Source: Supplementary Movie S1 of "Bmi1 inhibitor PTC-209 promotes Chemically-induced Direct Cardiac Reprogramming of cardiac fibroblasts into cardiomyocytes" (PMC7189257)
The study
The authors treat mouse fibroblasts, either embryonic fibroblasts (MEFs) or cardiac fibroblasts (CFs) from young adult C57BL/6 mice, with a cocktail of six small molecules (CRFVPT) intended to turn them into cardiomyocyte-like cells, without added genes. They test whether 24 h of pre-treatment with PTC-209, an inhibitor of the polycomb protein Bmi1, changes the outcome compared with DMSO. Cells are plated on Matrigel, kept in cocktail medium until day 16 (MEFs) or 20 (CFs), then moved to a cardiomyocyte maintaining medium and analysed around day 24 or 28.

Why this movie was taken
It is one of two representative live recordings of cultures put through this protocol. The caption does not say whether this one started from MEFs or CFs, whether it had PTC-209, or the day. It is a single greyscale field that looks like transmitted light, with no fluorescent marker described. Scale bar 100 µm. The frame interval and total duration are not stated.

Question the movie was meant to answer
Do cells in the treated culture show any spontaneous activity, and if so, where in the field and with what pattern in time?

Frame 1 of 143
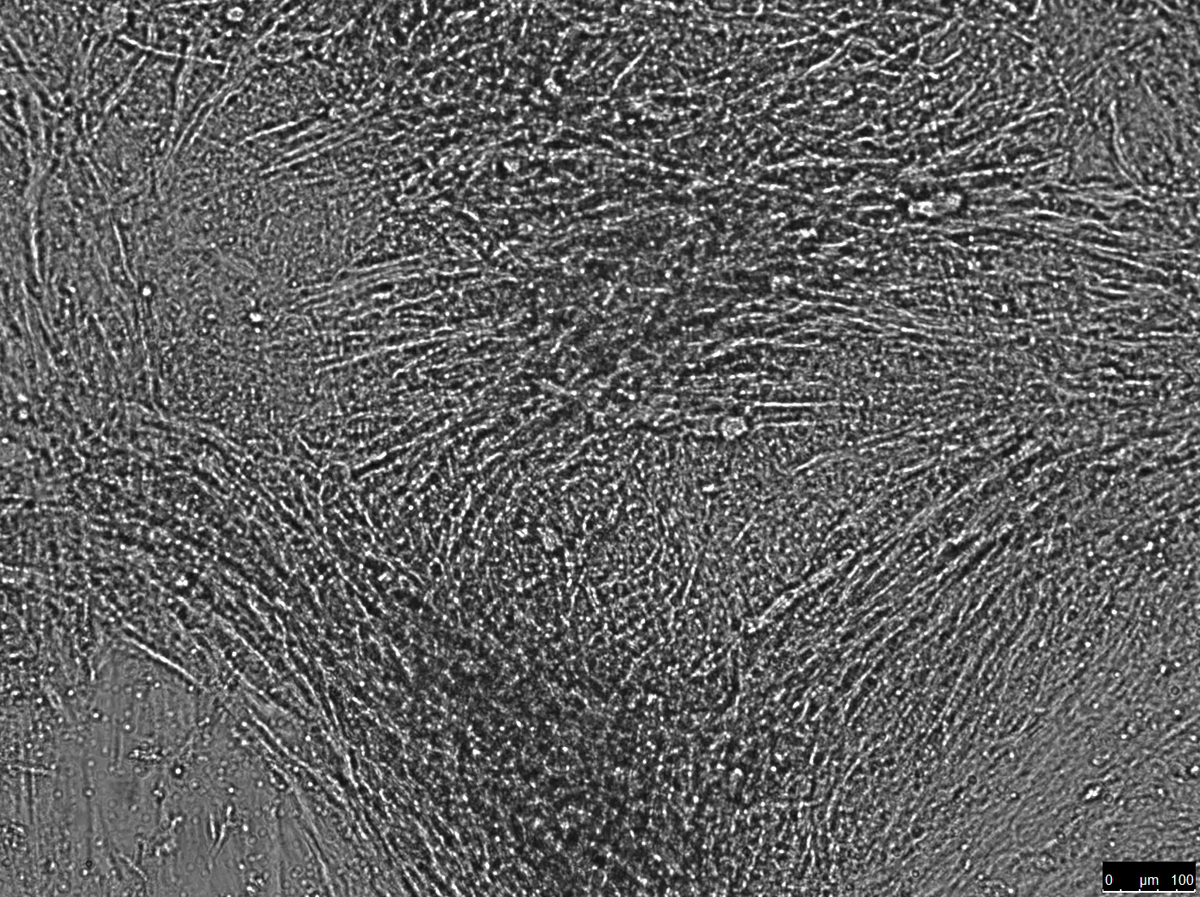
The culture is a crowded sheet of mouse fibroblasts, or cells derived from them, that six small molecules have been pushing toward a heart-muscle fate without added genes. Elongated cells pack side by side into curving bundles that meet at different angles, as confluent fibroblasts typically do when they align with their neighbours. Granular, crowded regions in the centre and lower middle are probably several layers thick, while one corner is nearly cell-free.

In working cardiomyocytes, a membrane depolarisation opens L-type calcium channels, the entering calcium releases more from the sarcoplasmic reticulum through ryanodine receptors, and calcium binding to troponin lets myosin pull on actin. SERCA and the sodium-calcium exchanger then clear the calcium and the cell relaxes. Gap junctions can carry the excitation to neighbours, and adhesions pass the force to them. PTC-209 is meant to lower Bmi1-dependent repression and so ease access to cardiac genes, but whether these cells received it is not stated.

The test is whether any cells shorten and relax repeatedly, alone or together. This first frame gives only the resting layout: no sarcomeres are resolved, and alignment alone cannot separate reprogrammed cells from fibroblasts or myofibroblasts, so contractile identity remains open.

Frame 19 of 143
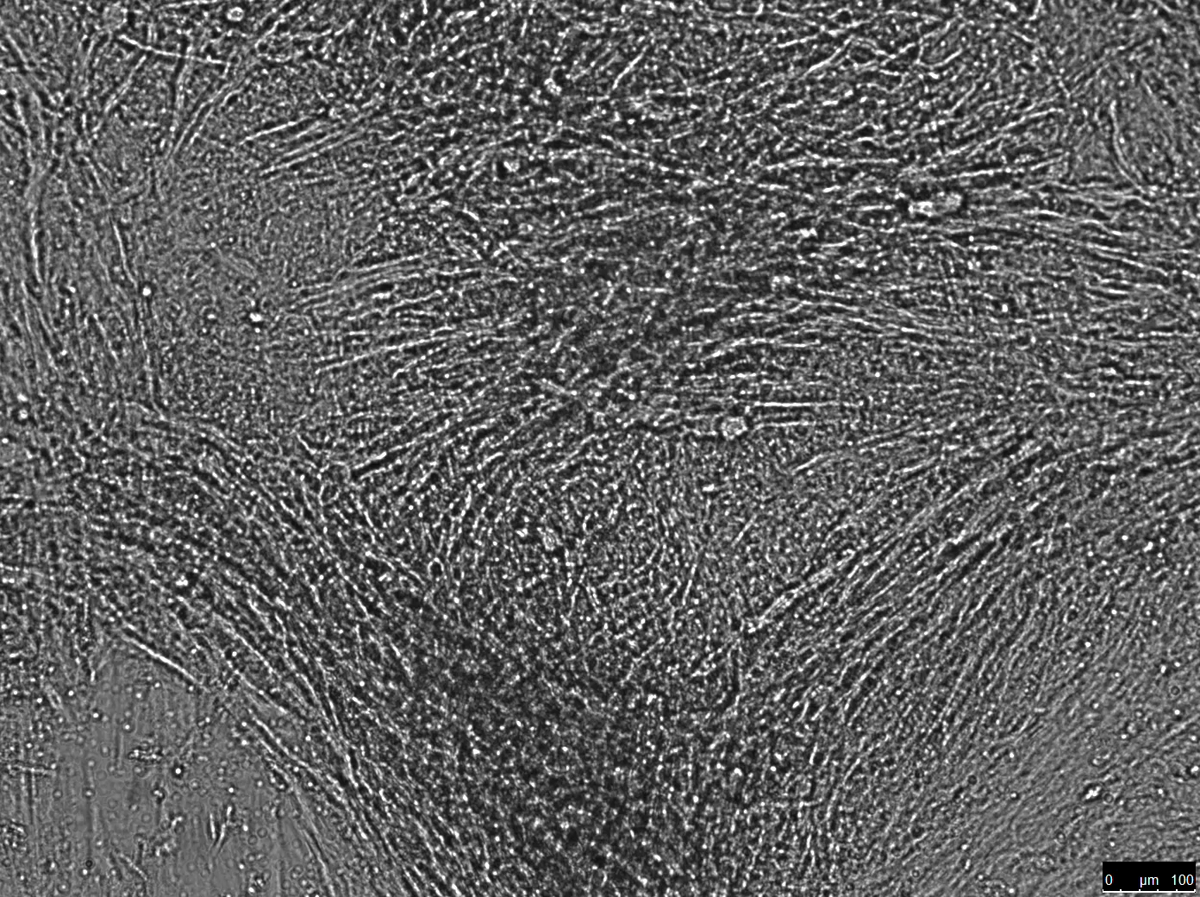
The culture is already beating, in several separate patches. Along the flank of the thick lower-central mass, two stretches of tissue are drawn toward each other at about frames 3, 10 and 16 and relax between, so cells there shorten and lengthen repeatedly. The upper-central bundle does the same at frames 10 and 16, as does the peripheral bundle beyond the thin granular area at frames 5 and 13. Single twitches cross the whorl (frame 8) and the strands above it (frame 11), and frame 19 catches a strip from the inner arc into the mass as it shortens.

Tissue moves only about 0.5–1.5 µm, and most twitches fill one or two frames. Fast shortening that rebounds completely fits excitation-contraction coupling rather than the slow, sustained pull of myofibroblasts, though calcium is not reported here.

The patches fire at different moments, so several independent pacemakers probably drive them. In the upper-central layer the same strands are pulled one way at frame 6 and the opposite way at frame 10, so they are probably passive tissue loaded by contractile units on either side. The free margin does not beat.

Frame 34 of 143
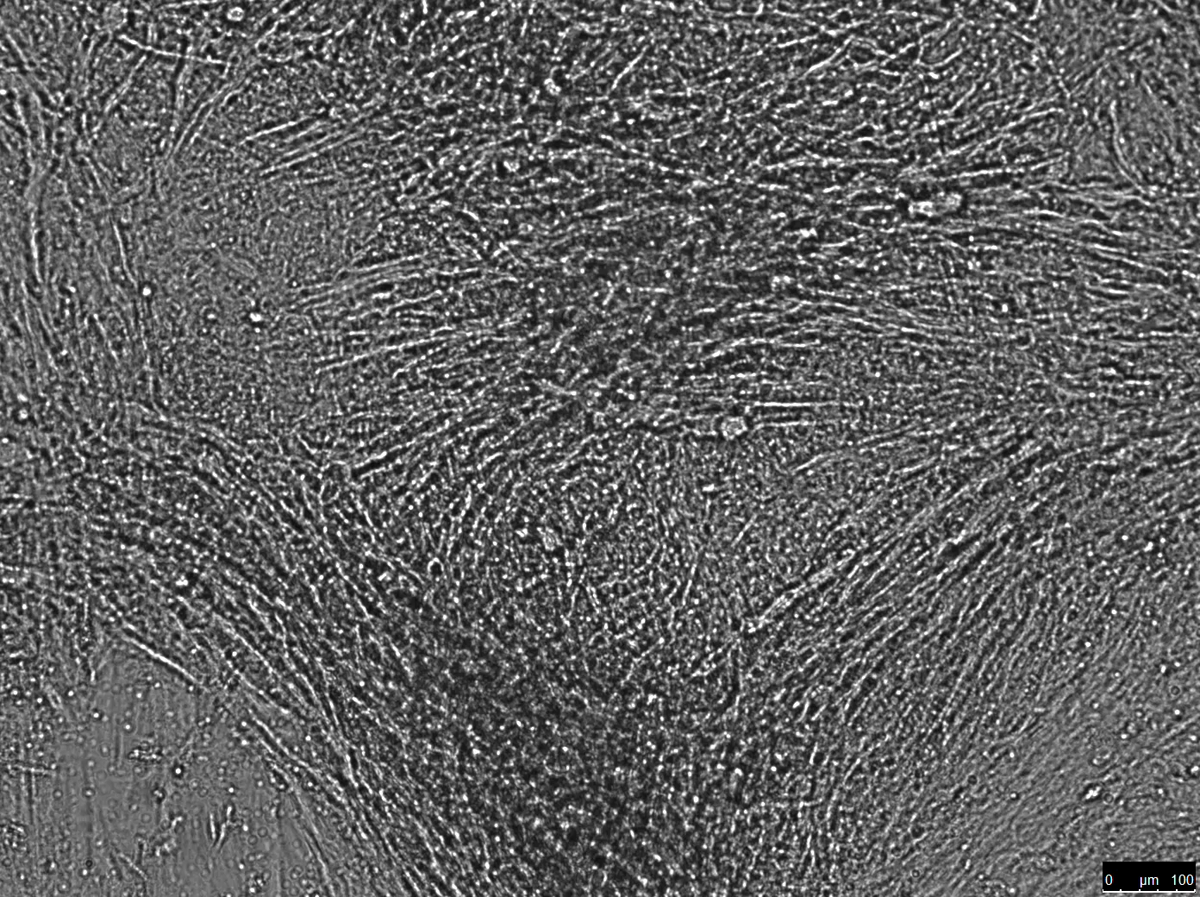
The patches keep beating, each to its own timing. The flank of the thick lower-central mass shortens at about frames 23 and 30, the same 6–7-frame interval as before, which suggests a stable local pacemaker. The upper-central bundle twitches at frames 22 and 29, and the patch beside it at about frames 24 and 34. The peripheral bundle fires at frames 21 and 30, and the strip between inner arc and lower-central mass at frame 30. Horizontal strands beyond the oblique fan shorten at about frame 29.

Frame 34 catches two sites shortening at once, the patch beside the upper-central bundle and the strands above the whorl, with resting tissue between them. Those two sites did not fire together at their earlier beats, so this is more likely coincidence than conduction.

Between twitches the strands return to rest, and around frames 26–28 almost nothing moves. That full relaxation fits cells that clear calcium after each beat and neighbours that recoil elastically. A patch is therefore a contractile unit working against softer, mostly passive tissue, not a sheet acting as one muscle.

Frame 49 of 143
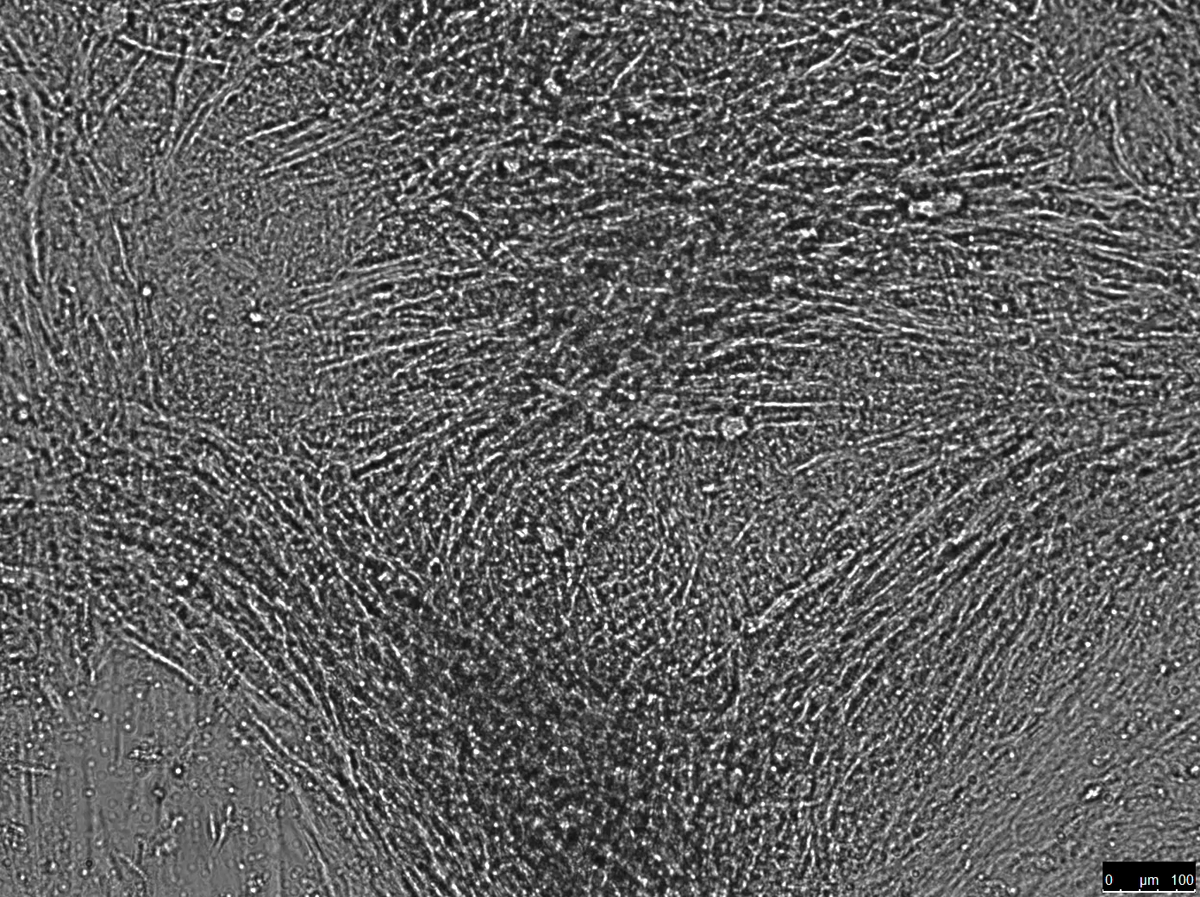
The culture goes on beating at several sites. The thick lower-central flank shortens at about frames 37, 43 and 49, so its 6–7-frame rhythm has now held through eight beats. The upper-central bundle twitches at frames 35 and 43, and the patch beside it at frame 44, pulling the shared strands the opposite way one frame later. The inner-arc strip shortens at frame 42, the strands above the whorl at frame 44 and the far horizontal strands at about frame 47. The peripheral bundle fires at frames 40 and 49, a slower beat of 8–10 frames.

The difference in rate is informative. If gap junctions carried current well across the sheet, the fastest or most stable pacemaker would be expected to entrain the rest. Here neighbouring patches hold different intervals, which suggests that fibroblast-like cells between them conduct poorly. In lined-up cardiomyocyte–fibroblast networks, signals slow as more fibroblasts intervene and synchrony can be lost (PMC3123623).

The layout recovers after every twitch, so beating is superimposed on steady tension and leaves no lasting remodelling.

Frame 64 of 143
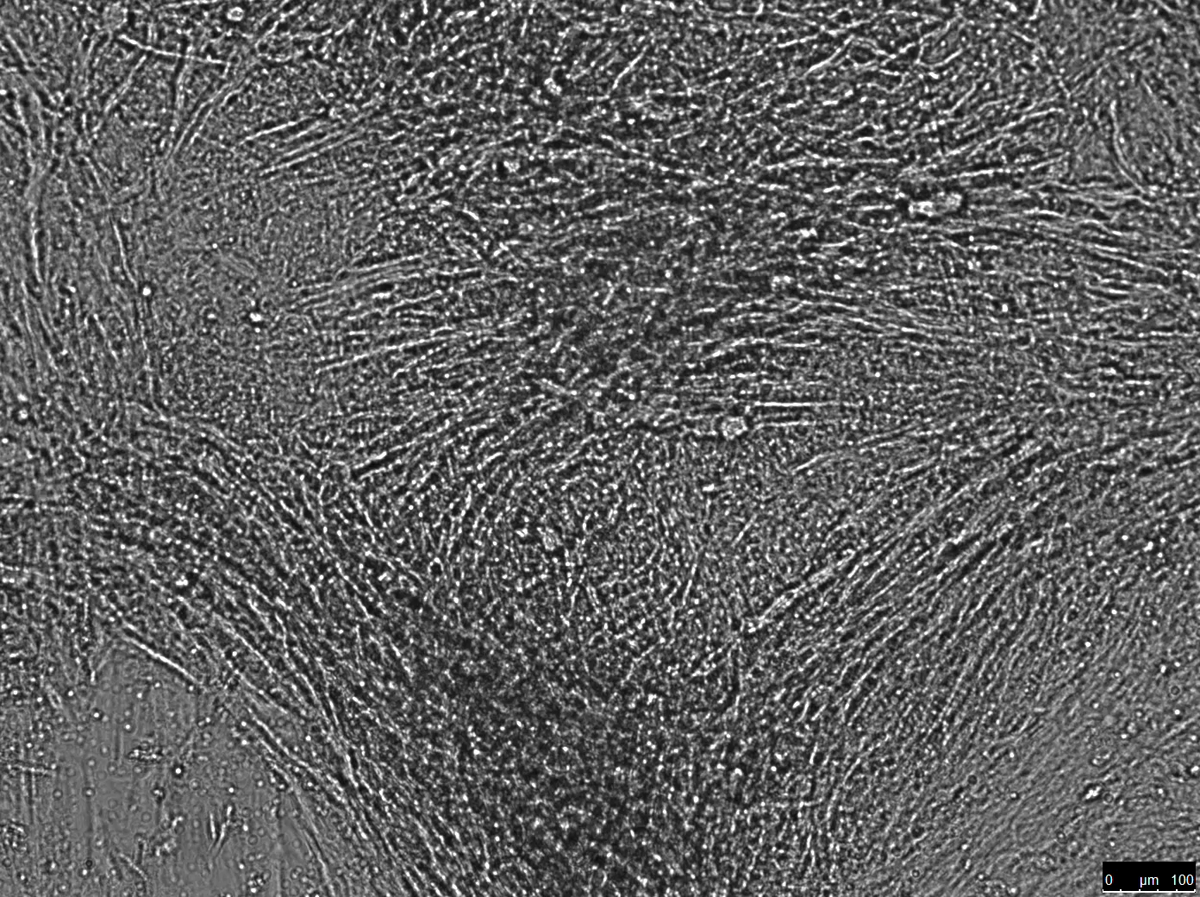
The beating sites continue, and one changes its rate. The peripheral bundle fires at frames 49, 54 and 60, so its interval falls from 8–10 frames to about 5–6. The lower-central flank keeps its steady beat at about frames 50, 57 and 63, while the upper-central bundle twitches at frames 51 and 58. The strands above the whorl shorten at frame 54, the inner-arc strip at frames 52 and 62, and the far horizontal strands at frame 59. The patch beside the upper-central bundle, which beat about every 10 frames until frame 44, gives no clear twitch here.

A pacemaker that speeds up while its neighbours do not is probably responding to its own cells: a steeper diastolic depolarisation, a changed calcium load, or a shift in which cells lead. The silent patch may have failed to reach threshold, or its signal may be blocked. The two sites lie well apart, so I cannot link them.

At frame 59 cells in the oblique fan also shorten slightly, by a few tenths of a micrometre, so even this thinner region contains weak contractile activity.

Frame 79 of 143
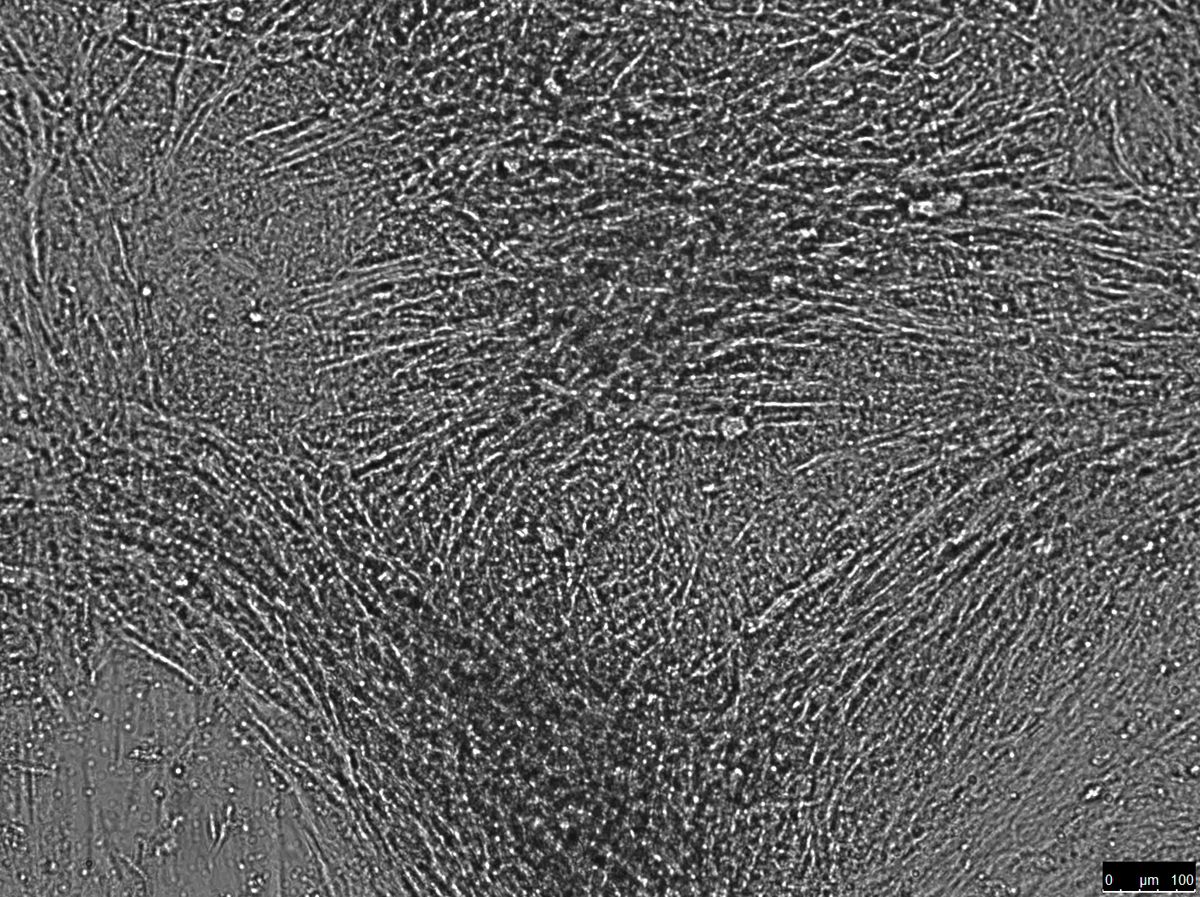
More of the culture joins in. The arc of elongated cells curving around the nearly cell-free area shortens at about frames 70 and 75, its two ends moving toward each other by 0.5–0.8 µm each, after a long silence. A bundle next to the peripheral one gives a single strong twitch at frame 71. At frame 77 the lower edge of the upper-central layer, near the rounded cell, shortens clearly for the first time.

The established sites continue: the lower-central flank at about frames 70 and 77, the upper-central bundle at 66 and 73, the peripheral bundle at 65, 73 and 79, the strands above the whorl at 65 and 76, and the whorl at 66. Sites that fire rarely could have weak automaticity and need a chance depolarisation to reach threshold, whereas the flank behaves like a regular pacemaker.

At frame 70 the moving zone spans the arc and the flank together, which could mean brief conduction or two beats overlapping. The cells at the arc's free margin still do not retract, so the contraction is probably carried by strands deeper in the arc.

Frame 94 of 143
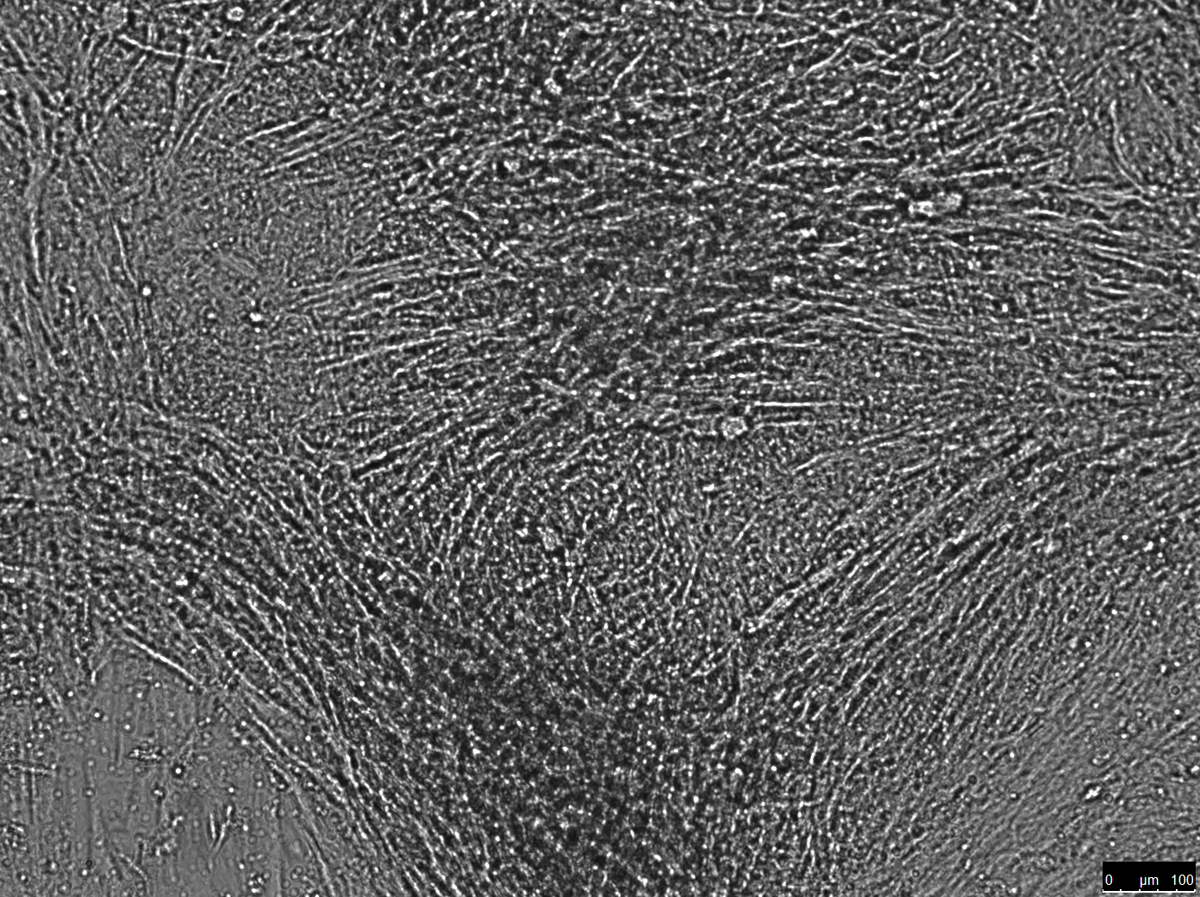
Beating reaches one of its widest extents and then pauses. At frame 81 the arc, the inner-arc strip and the thick lower-central mass shorten in the same frame, moving a continuous zone nearly 1 mm across, while the upper-central bundle makes a small twitch of its own. These lower patches usually fire separately, so the overlap may be a brief spread of excitation or simply chance, and the frame spacing is too coarse to show a wavefront.

The whorl shortens at frame 86 and pulls its bright cell cluster by only about 0.2 µm. The lower edge of the upper-central layer twitches at frame 89, and at frame 92 the upper-central bundle, the peripheral bundle and the strands above the whorl shorten together. The lower-central flank keeps time at about frames 83 and 90. Far horizontal strands beat at frames 80 and 91.

By frame 94 almost every site is relaxed. Such a gap is expected when several unlinked rhythms all happen to be in diastole, so stillness here does not mean that cells have lost excitability.

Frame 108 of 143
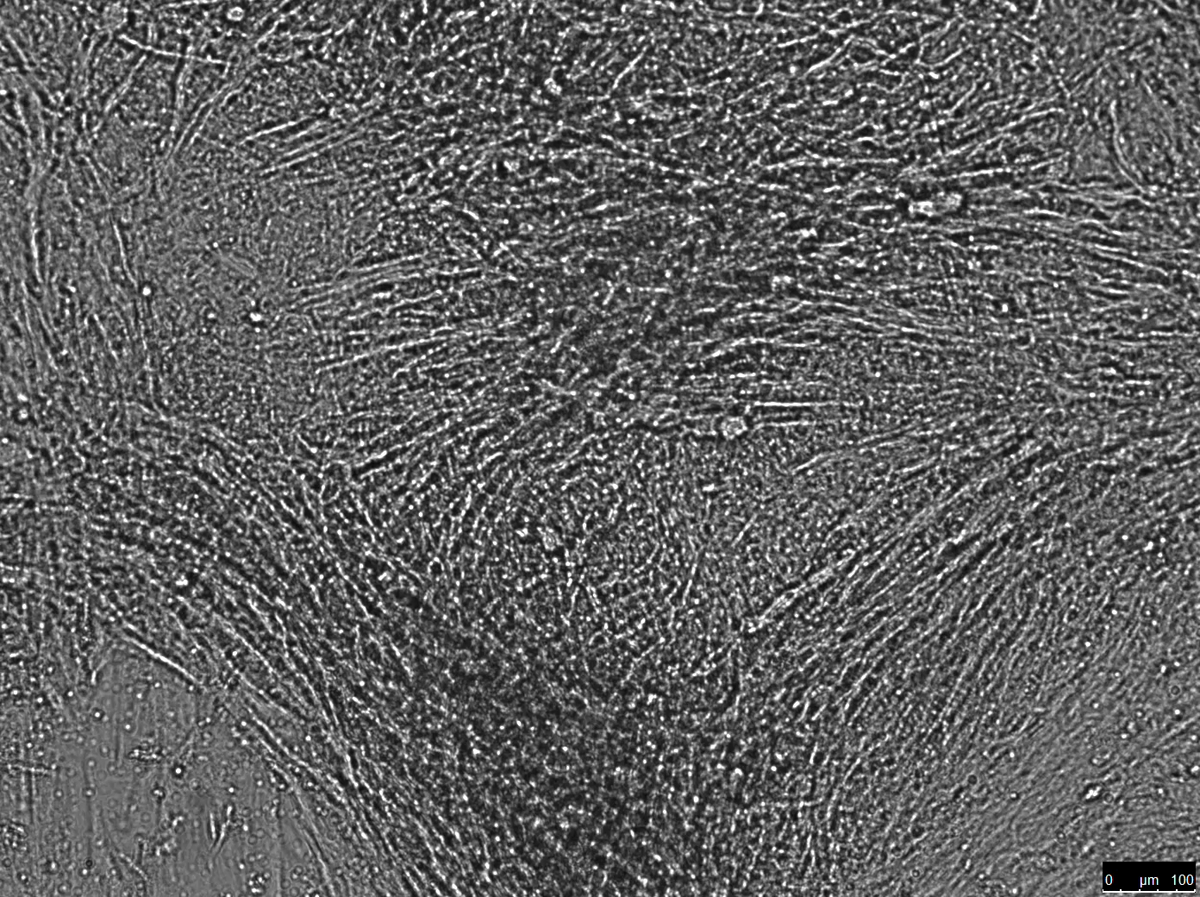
The culture beats at many sites, and the upper-central bundle is speeding up: its twitches come at frames 97, 102 and 106, about every 5 frames instead of 6–8. Some of these beats look much smaller than others. The cells may contract unevenly, or a frame may catch them part-way through relaxation, since a twitch barely fills one frame.

Elsewhere the lower-central flank shortens at about frames 97 and 103, the peripheral bundle at 98 and 106, the whorl at 99, and the inner-arc strip and far horizontal strands at 101. At frame 107 the lower edge of the upper-central layer contracts and draws the strands above the whorl one way; at frame 108 a twitch between the arc and those strands pulls them back the other way. Frame 108 is thus a contraction peak, with the two ends of that bundle drawn together by roughly 2 µm.

Opposite pulls on the same strands in successive frames need at least two contractile units sharing a passive link. They could be two fields of cells in sequence, but their intervals differ, so one does not simply trigger the other.

